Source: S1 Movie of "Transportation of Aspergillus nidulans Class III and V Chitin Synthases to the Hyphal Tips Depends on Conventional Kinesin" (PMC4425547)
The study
The authors film two fluorescently tagged chitin synthases, ChsB (class III) and CsmA (class V, with a myosin motor-like domain at its N-terminus), in living hyphae of the filamentous fungus A. nidulans, and test how they are transported and localized, including in strains lacking the kinesins KinA or UncA.

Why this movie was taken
It is part of the basic description of where CsmA is found in living hyphae with no kinesin gene deleted. A single hypha is shown, in one panel. Green is GFP fused to the N-terminus of CsmA, expressed from the alcA promoter in glycerol minimal medium (derepressing conditions); the strain is probably EGFP-CsmA1, as in the matching figure. Cells were grown on cover slips at 30°C overnight or for 1 day and imaged by fluorescence microscopy with a 63x oil objective. Frames are about 400 ms apart, for about 30 s; the printed clock is in seconds. Scale bar 2 µm.

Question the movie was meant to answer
Where is GFP-CsmA located in the hyphal tip region, and does its distribution change over half a minute?

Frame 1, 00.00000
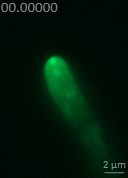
This hyphal tip is a cell that grows at one end: secretory vesicles deliver membrane and wall-building enzymes to the apex, where chitin synthases in the plasma membrane extrude chitin into the new wall. In filamentous fungi generally, kinesins on microtubules carry cargo over long distances, vesicles gather in the Spitzenkörper just behind the apex, and actin and myosin act in the final steps. CsmA combines a chitin synthase with a myosin motor-like domain, which other work shows binds actin, so it could be held near apical actin as well as delivered there. With both kinesins present, the movie tests whether that location is stable over half a minute.

GFP-CsmA is already polarized. It is most concentrated in a compact spot about 0.4 µm behind the apex, within about 0.1 µm of the midline of the tilted tip, with a weaker patch a little over 1 µm behind the spot. The spot is probably a Spitzenkörper-like vesicle cluster, perhaps with some enzyme at the membrane; no separate membrane line is resolved. Diffuse signal fills the cytoplasm and fades rearward, which may reflect unresolved carriers, out-of-focus light or protein made from the derepressed alcA promoter. One frame cannot show whether the hypha is growing or CsmA is moving.

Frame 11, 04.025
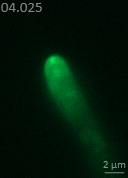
The hypha keeps CsmA concentrated at the same apical site over these 4 s. The compact GFP-CsmA spot persists under the dome, close to the tip's midline, so it is not a vesicle passing through. It could be a stable structure, or a pool whose arrivals are balanced by fusion and recycling; total fluorescence cannot separate these. Tethering to apical actin through the motor-like domain remains possible but untested here.

Behind the apex, CsmA is less steadily arranged. The nearby patch draws out toward the spot near 3 s and becomes distinct again by 4 s, while a faint patch about 4 µm back spreads across the hypha. These changes probably reflect carriers or endomembranes shifting through focus; no single carrier can be followed toward or away from the tip.

The apex edge and its spot move forward together by just under 0.1 µm, while the hypha farther back and a dim zone about 2.3 µm behind the spot stay in place. Tip growth would do this, but the step is near the resolution limit.

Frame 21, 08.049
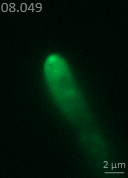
The hypha keeps its main CsmA pool with the apex as the tip advances by another 0.1 µm or so. The GFP-CsmA spot moves forward with the edge and stays near the midline under the dome. The rear of the hypha again stays put, so growth becomes the likely cause. The rate since the start, about 1.4 µm/min, is slightly above the roughly 1 µm/min known for *A. nidulans* at 30°C (PMC5880334). If so, the pool must be continually repositioned, by tethering or by balanced delivery and recycling.

Farther back, the subapical signal rearranges without a traceable carrier. The patch just behind the spot briefly stretches along the hyphal axis, then merges into a broad apical haze. Behind this haze, the dim zone present from the start stands out more clearly, and the faint patch about 4 µm back persists beyond it. The dim zone does not advance with the tip, so it may be a stationary organelle that excludes CsmA rather than a local loss of carriers; its identity is unknown.

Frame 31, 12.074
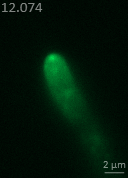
The hypha keeps its main CsmA pool under the dome as spot and apex edge advance together by about 0.1 µm. The GFP-CsmA spot keeps the same distance from the edge, so the pool is carried along with the growth site. That fits a Spitzenkörper-like cluster that travels with the apex, or actin-linked CsmA holding there.

Behind the spot, the broad haze weakens by roughly a tenth, while the spot loses only a few percent. Toward 11–12 s the remaining signal contracts back into a patch just over 1 µm behind the spot, now slightly to one side of the midline. Carriers leaving focus or regrouping could explain this; the small general dimming may be bleaching or illumination, but it does not account for the unequal loss.

The patch about 4 µm back fades near 11 s and then returns in nearly the same place, so it is probably a recurring or persistent membrane site moving through focus. Neither it nor the dim zone in front of it advances with the tip, so growth gains support over uniform drift.

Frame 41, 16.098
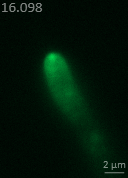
The hypha keeps its main CsmA pool at the apex while the membranes supplying or surrounding it rearrange. The GFP-CsmA spot stays near the midline under the dome and moves forward with the tip edge by about 0.1 µm, while the rear of the hypha does not advance.

Behind the spot, CsmA first gathers into a recognizable patch near 14 s, then spreads into a haze along one flank. By 16 s a wedge of signal joins this haze to the apical pool. It may be carriers crowding into the Spitzenkörper region, or recycling membrane leaving it; no carrier shows a direction. That flank brightens by nearly a tenth while the opposite flank does not, so CsmA has become unevenly distributed across the tip, and bleaching cannot be the main cause of that flank's earlier weakening.

The patch 4 µm back dims slightly but does not advance, again favouring growth over uniform drift. Another, nearly 10 µm back, becomes more distinct in nearly the same place, probably an endomembrane compartment entering focus rather than cargo in transit.

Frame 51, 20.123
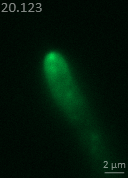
The hypha keeps its main CsmA pool at the apex while CsmA just behind it gathers again into a separate patch. The apical GFP-CsmA spot stays bright and near the midline under the dome. The tip edge creeps forward by a little under 0.1 µm, but any advance of the spot is too small to separate from its changing shape.

The wedge that joined the pool to the flank haze at 16 s gives way to a patch about 1 µm behind the spot and slightly to the same side, clearest near 19 s and still present now. Because this patch keeps returning at about the same distance from the tip, it may be a favoured staging or recycling site rather than a chance cluster of carriers, though no exchange with the apical pool is visible.

The patch 4 µm back sharpens and then softens without advancing. The compartment nearly 10 µm back changes from a rounded to a lengthwise-drawn shape, perhaps as endomembrane deforms or neighbouring elements enter focus. Neither releases a traceable carrier.

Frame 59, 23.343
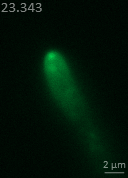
The hypha keeps its main CsmA pool at the apex, and behind it the smaller CsmA patch blurs and sharpens again. The apical GFP-CsmA spot stays compact and near the midline under the dome, moving forward by just under 0.1 µm with the tip edge. This again fits continual repositioning of the enzyme, whether by tethering or balanced traffic.

The patch about 1 µm behind the spot spreads toward one flank until about 22 s, without disappearing, then tightens by 23 s into a rounder focus, separated from the spot by a dimmer zone. Its persistence at a similar distance from the apex supports a favoured staging or recycling site that keeps pace with the tip, but no carrier crosses the gap.

Between about 20.5 and 22.5 s the whole hypha, spot included, dims by roughly a tenth, which points to illumination or focus rather than loss of CsmA from one place. The patch 4 µm back fades further than this and is only faint by 23 s. It may shift tipward by 0.1–0.2 µm, so here it does not help separate growth from drift. The compartment nearly 10 µm back dims but remains recognizable.

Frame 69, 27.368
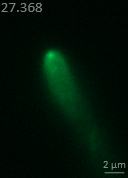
The hypha keeps its main CsmA pool at the apex while the smaller pool behind it disperses. The GFP-CsmA spot stays compact and near the midline under the dome as spot and tip edge advance together by a little under 0.1 µm. Weak signal farther back may also shift slightly tipward, so drift could contribute to a movement that otherwise fits growth.

The patch about 1 µm behind the spot flattens by about 24 s, stretches along one flank near 25 s and then fades into haze. The spot keeps its brightness and does not clearly enlarge as this happens, so the movie gives no sign of bulk transfer to the apex. Carriers spreading out or leaving focus would explain it.

A faint patch about 4 µm back remains until about 26 s before blurring into the cytoplasmic signal, and the compartment nearly 10 µm back persists, now drawn lengthwise, probably as an elongated endomembrane or neighbouring elements in line.

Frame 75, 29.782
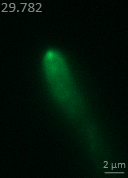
The hypha ends the half-minute with its main CsmA pool still at the apex. The GFP-CsmA spot stays compact and near the midline under the dome. Spot and tip edge advance together by less than 0.1 µm, and faint signal farther back may also shift slightly tipward, so drift may contribute to this last step.

Behind the spot, CsmA regathers from haze into a faint, broad patch 1.2–1.3 µm back, briefly blurs, and is visible again at the end. This adds to the case for a recurring staging or recycling site that keeps pace with the tip, still without visible exchange. The patch 4 µm back does not clearly re-form, and the compartment nearly 10 µm back dims slightly but stays recognizable as a thin, lengthwise chain.

Over the whole movie, CsmA stays at the apex while the tip edge extends by about 0.7 µm. The hypha behind shows almost no net displacement, so most of this is growth, at about 1.3 µm/min. The signal just behind the apex rearranges within a second or two. The stable apical pool fits either actin-linked retention or balanced delivery and removal; this movie cannot separate them, nor show what either kinesin contributes.

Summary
A hyphal tip grows by delivering wall-building enzymes to its apex, so it must keep chitin synthase there as the apex advances. In this hypha, GFP-CsmA stays concentrated from 0 to 29.8 s in one compact spot, about 0.4 µm behind the tip edge and within about 0.1 µm of the tip's midline. Spot and edge advance together by 0.6–0.7 µm, about 1.3 µm/min, while the hypha behind shows almost no net displacement. This is therefore mostly tip growth, close to the roughly 1 µm/min known for this species (PMC5880334), although slight drift may contribute in the last 10 s. The spot is probably a Spitzenkörper-like vesicle cluster; tethering to actin through the motor-like domain or balanced delivery and recycling could each maintain it.

Just over 1 µm behind, CsmA alternates between patch and haze: patch at 0 s, broad haze at 8 s, patch near 12 s now slightly to one side, a wedge joining the spot at 16 s, distinct patch near 19 and 23 s, haze near 27 s, and a faint broad patch at the end. A dim zone and a weak patch farther back stay nearly in place for the first 20 s as the tip moves away from them. The whole hypha, spot included, dims by roughly a fifth, partly in steps, so illumination or focus contributes besides bleaching. No carrier can be followed.

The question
The movie answers the location question clearly for this one hypha, and the stability question partly. CsmA is concentrated in a spot at the apex, with a weaker, variable pool just behind and diffuse signal fading rearward. The frames at 0, 8.0, 16.1, 23.3 and 29.8 s all show the apical spot in nearly the same place relative to the advancing edge, so the main distribution is stable. The subapical pool does change, as 8.0, 16.1 and 23.3 s show. The spot is not CsmA's only arrangement: another hypha filmed in the same study carries it as a crescent along the apical membrane. The movie cannot resolve plasma membrane from vesicles, reveal whether molecules in the spot turn over, or identify kinesin contributions. Expression from alcA may also raise the diffuse signal.

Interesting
1. CsmA repeatedly gathers just over 1 µm behind the apical spot, at similar spacing as the tip advances. This could be a staging or endocytic recycling site, or membrane moving through focus. The class III enzyme ChsB is taken up by a subapical collar of actin patches and returns to the apex through the late Golgi (PMC5880334); whether CsmA does the same is not shown here. Confidence is moderate that it recurs, low on its identity. Test with fast three-dimensional imaging alongside markers for actin patches, late Golgi and endosomes.

2. CsmA's arrangement may depend on growth. This hypha extends with CsmA in a spot, whereas the tip of the hypha with the membrane crescent does not advance during its 28 s. In *Botrytis*, hyphae with a rounder apical chitin synthase cluster elongate faster (PMC12704382). Confidence is low, with one hypha of each kind. Test by measuring spot shape and extension rate in many hyphae, and in single hyphae as they slow or restart.

3. The apical spot stands out more in the last few seconds because the pool behind it disperses; the spot itself fades about as much as the hypha as a whole. Selective resupply or retention at the apex is therefore possible but not shown. Confidence is low. Test by bleaching the spot and measuring recovery, with and without actin disruption and with a mutated motor-like domain.

